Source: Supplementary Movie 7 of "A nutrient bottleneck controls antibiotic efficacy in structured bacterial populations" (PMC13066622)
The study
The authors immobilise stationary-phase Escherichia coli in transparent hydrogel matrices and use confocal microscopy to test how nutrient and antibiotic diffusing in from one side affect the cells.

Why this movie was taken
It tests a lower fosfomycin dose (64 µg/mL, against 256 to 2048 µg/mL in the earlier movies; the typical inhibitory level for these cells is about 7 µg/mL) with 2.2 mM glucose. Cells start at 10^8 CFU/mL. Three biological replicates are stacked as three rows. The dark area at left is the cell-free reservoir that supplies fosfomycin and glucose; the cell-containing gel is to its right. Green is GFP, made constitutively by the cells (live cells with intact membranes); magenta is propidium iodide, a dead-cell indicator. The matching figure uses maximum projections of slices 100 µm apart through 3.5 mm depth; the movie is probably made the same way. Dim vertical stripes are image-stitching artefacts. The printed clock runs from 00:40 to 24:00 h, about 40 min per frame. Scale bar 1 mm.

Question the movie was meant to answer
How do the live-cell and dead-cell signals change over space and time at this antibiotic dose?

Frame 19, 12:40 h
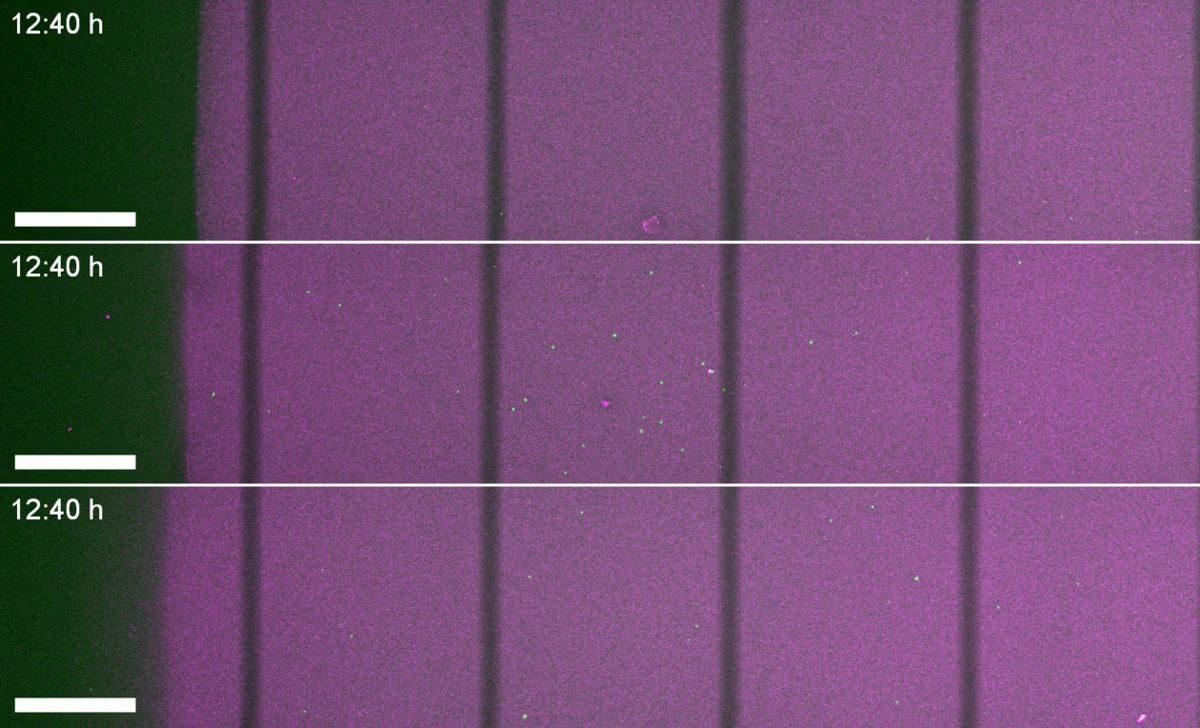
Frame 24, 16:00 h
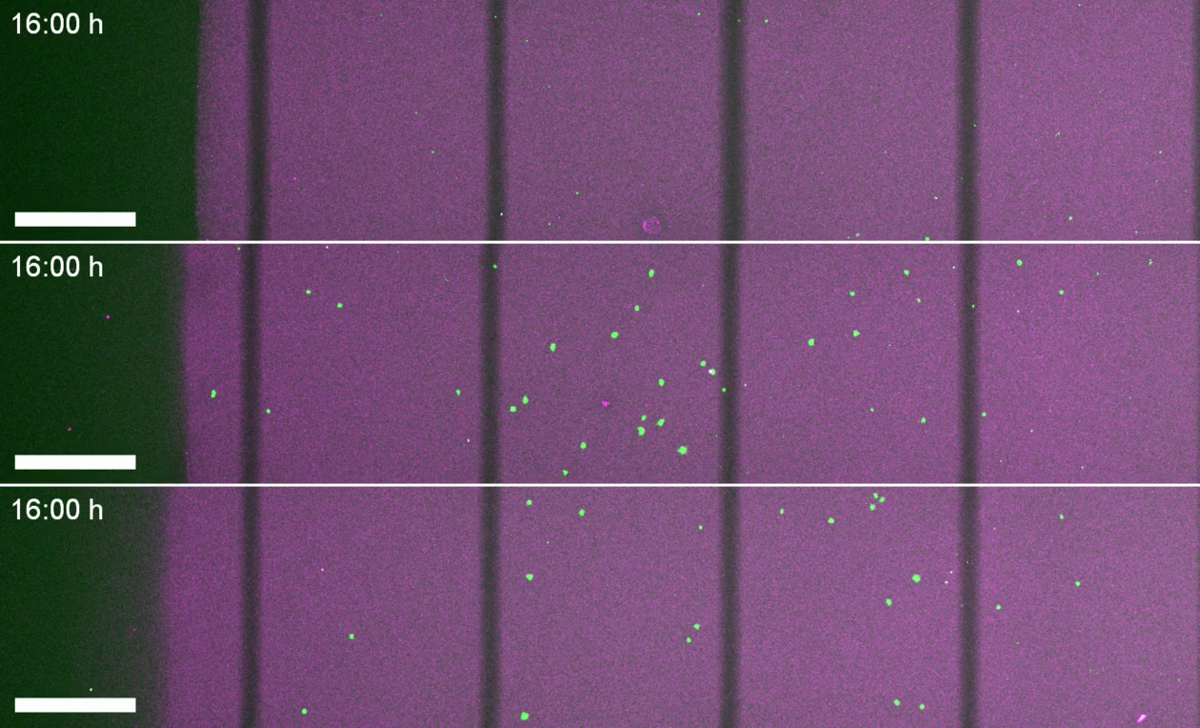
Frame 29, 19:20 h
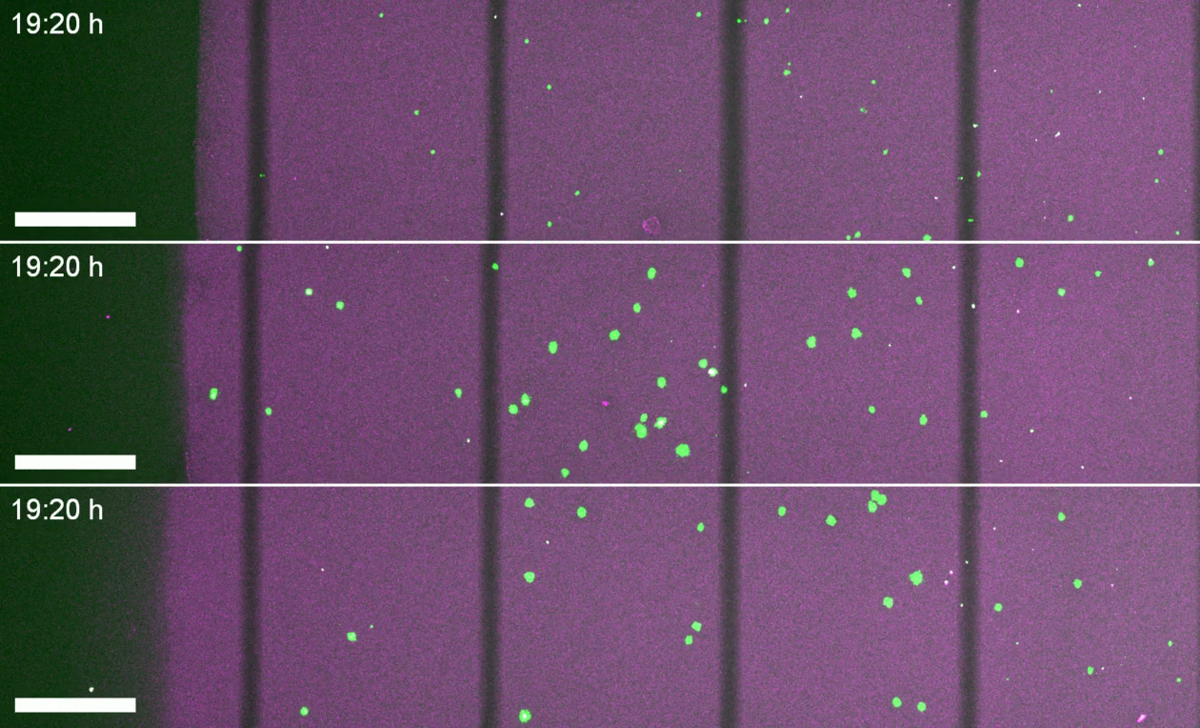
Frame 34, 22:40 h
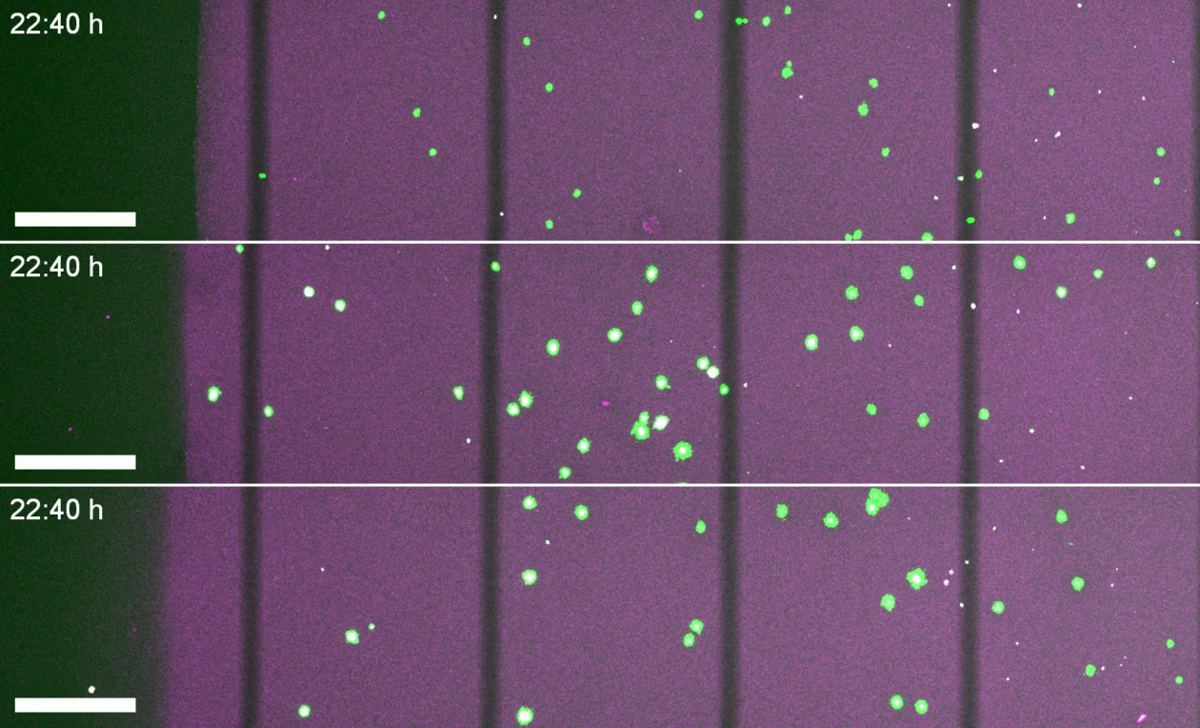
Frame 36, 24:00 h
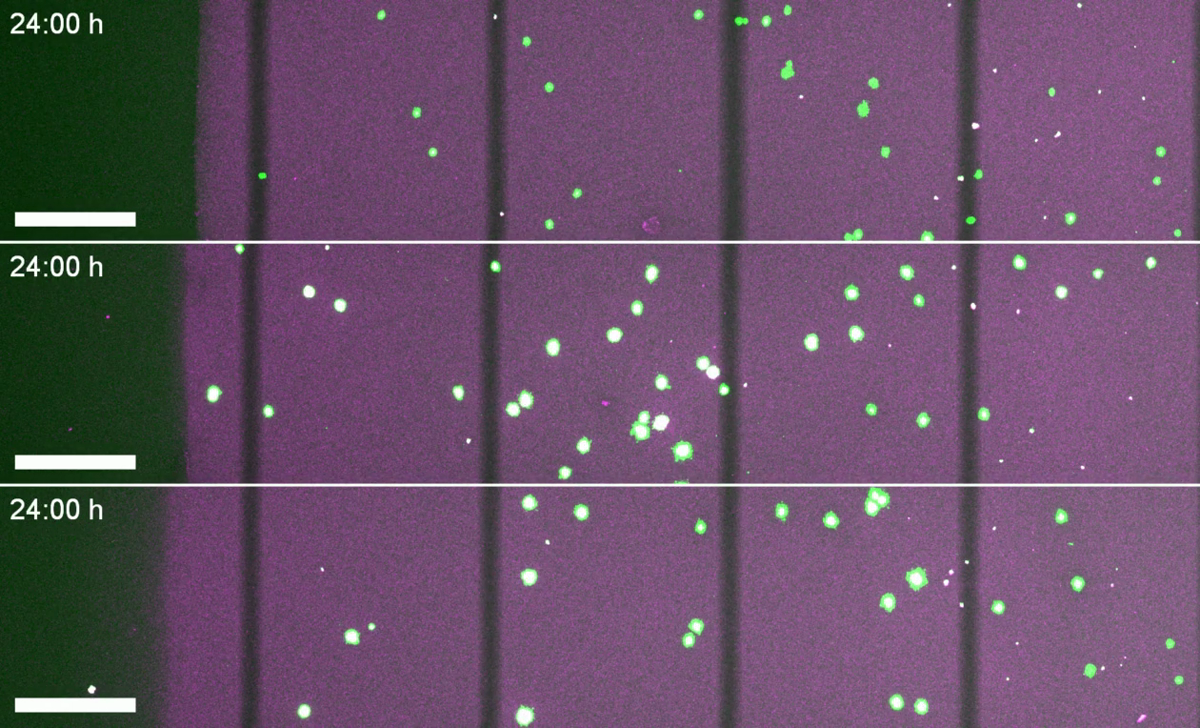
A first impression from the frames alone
Colonies look too large for single founders growing at the authors' stated maximal rate. Seen: points are detectable from about 10:40 and many colonies approach 0.1 mm across by 19:20. Established arithmetic: 0.32 per hour means a doubling of about 2.2 h, so under nine doublings (a few hundred cells) by 19:20, which would pack into roughly 10 µm. A 0.1 mm packed sphere holds of order 10^5 cells, or about 17–18 doublings. Even if apparent width is inflated twofold, about 15 doublings in 19 h are needed. Inference: the founders grew much faster than that rate and started almost at once, or were clumps, or the cells are swollen or loosely packed under MurA inhibition. An almost immediate start would mean they grew through the killing wave, which favours resistance present from the beginning over late regrowth of dormant tolerant cells.

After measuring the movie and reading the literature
Survivor colonies outgrow the paper's stated growth rate
Most bacterial colonies that reappear in this movie after the antibiotic has killed their neighbours enlarge at about 0.6 per hour, roughly twice the maximum rate used in the paper's model but ordinary for E. coli on glucose, so they can come from single resistant cells without anything unusual.

What could not be tested comes first. No movie shows untreated parent cells forming colonies in this gel, and the pixels cannot count cells. The cause of the fast growth is therefore open.

After fosfomycin and glucose sweep through a dense sheet of E. coli, a few dozen green colonies per replicate appear among the dead. The first reader thought them too large for single cells growing at the authors' 0.32 per hour.

The colonies are large. In the middle and bottom replicates the median diameter is 72 µm at 19.3 h, though only 13 of 101 reach 90 µm by then. Edges are sharp and a stricter threshold trims 15-25%, so glow is not the main cause.

Enlargement is faster than the model constant. Following each colony for 2.7 h from 30 µm, 80 of 89 exceed 0.32 per hour, median 0.60; nine do not. Movie 9 agrees, 76 of 78. Movie 8 agrees only in part, 195 of 296. High-dose Movie 4 shows no colonies. Slopes assume constant packing, and widely spaced optical slices may bias them upward.

This is probably ordinary. The 0.32 value is a liquid plate-reader fit, while E. coli on glucose-minimal agar is reported at about 1.0 per hour, again with exponential then linear colony growth (PMC6411370). The inference is that the constant is low for these cells.

Large clumps as founders are disfavoured: 66 birth sites average no early excess, although a dim clump could hide in the green background. The authors' resistance profile predicts about 40 founders per row here, against 30-39 counted, but overpredicts two- to fivefold in Movies 8 and 9.

When the founders started is unsettled in this movie: anywhere from the beginning to about 5-6 h, depending on rate. Movie 9 is more informative because its front is slow. There, 32 of 102 colonies reach 30 µm within four hours of local death. If densely packed they must have divided beforehand; if very loosely packed, or if the front is tilted in depth, they need not have. Another 21-26 of 102 lag nine hours or more.

So the interpretation is partly supported: faster growth is measured, an immediate start is not shown, and growth through the killing is an inference for about a third of colonies in one other movie. None of this separates genetic from phenotypic resistance.

The paper already attributes the colonies to pre-existing resistant cells and declined to characterise them further in review. What remains new is the rate against the model constant and the Movie 9 timing: a modest result.

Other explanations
(1) Clumps of hundreds growing at 0.32/h (about 5-8%). Would need about 450-700 founder cells for large colonies. Against: 80 of 89 slopes exceed 0.32; 66 birth sites show mean excess 0.04 +/- 0.24 grey levels at 0.7-2.7 h versus a median 6.4 at 12 h. Limits: no synthetic clump was injected, single-site scatter is 1.96, 1 of 66 sites is bright early, and the green background plus projection can hide dim clumps. Small clumps are not excluded.
(2) Glow, saturation, projection (about 5% as main cause). Size inflation is modest. But slices 100 µm apart make an off-plane colony cut first small, then grow too fast, so slopes can be biased upward; I did not model this.
(3) Loose, swollen or filamentous cells (about 12% as sole cause; likely contributor). Constant loose packing does not change slopes, but falling packing or continuing cell swelling would raise them. Not resolvable at this scale.
(4) Late regrowth of dormant cells (about 10% in general). Disfavoured, given dense packing, for 32 of 102 colonies in S9; allowed for 21-26 of 102 there and for this movie if growth is near 1/h.
(5) Food from lysed neighbours or spent LB: plausible, untested, not exclusive. S8, with more colonies, is slower (median 0.41), which would fit competition for food, also untested.

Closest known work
PMC13066622 (opened, source): same colonies and pre-existing-resistance reading; no colony kinetics found. Nearest otherwise: PMC6411370 (opened): E. coli colonies from single cells on glucose-minimal agar, about 1.0/h, exponential for about 10 h then linear, packing about 0.68; same growth shape, but on agar without drug and with faster linear expansion (45 µm/h radius). PMC12993851 (opened): fosfomycin killing then regrowth with heteroresistance in E. coli knockdowns, in liquid, no colonies. PMC13660352 (opened): E. coli microcolonies in granular hydrogel, rough but only about 270 µm3 at 24 h in a crosslinked matrix. PMC6240765 (opened, no growth-rate match). PMC9093743 (abstract only). Left as new: only the measured enlargement rate here against the model constant, and the S9 timing relative to the front.

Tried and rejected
The 35-of-35 sample is withdrawn as the headline because it selected early large colonies; 80 of 89 replaces it. The claim that all six S8/S9 replicates repeat the effect is withdrawn: in S8 101 of 296 are at or below 0.32/h. 'A few before the front' in S9 depends on threshold (5, 0, 4 of 102). Brightness as cell counter: colonies clip. Linear diameter extrapolation to zero (10-11 h) is not a birth time. Local front against colony time in S7 is weak (rho 0.17, 0.42, 0.14); stronger in S8 (0.38-0.52) and S9 (0.52-0.78). Zeros for touching or edge colonies in a check were ignored. Stacked pre-detection rise in row 2 of S7 (about 0.78/h) may be steepened by maximum projection and is not used as the main rate.

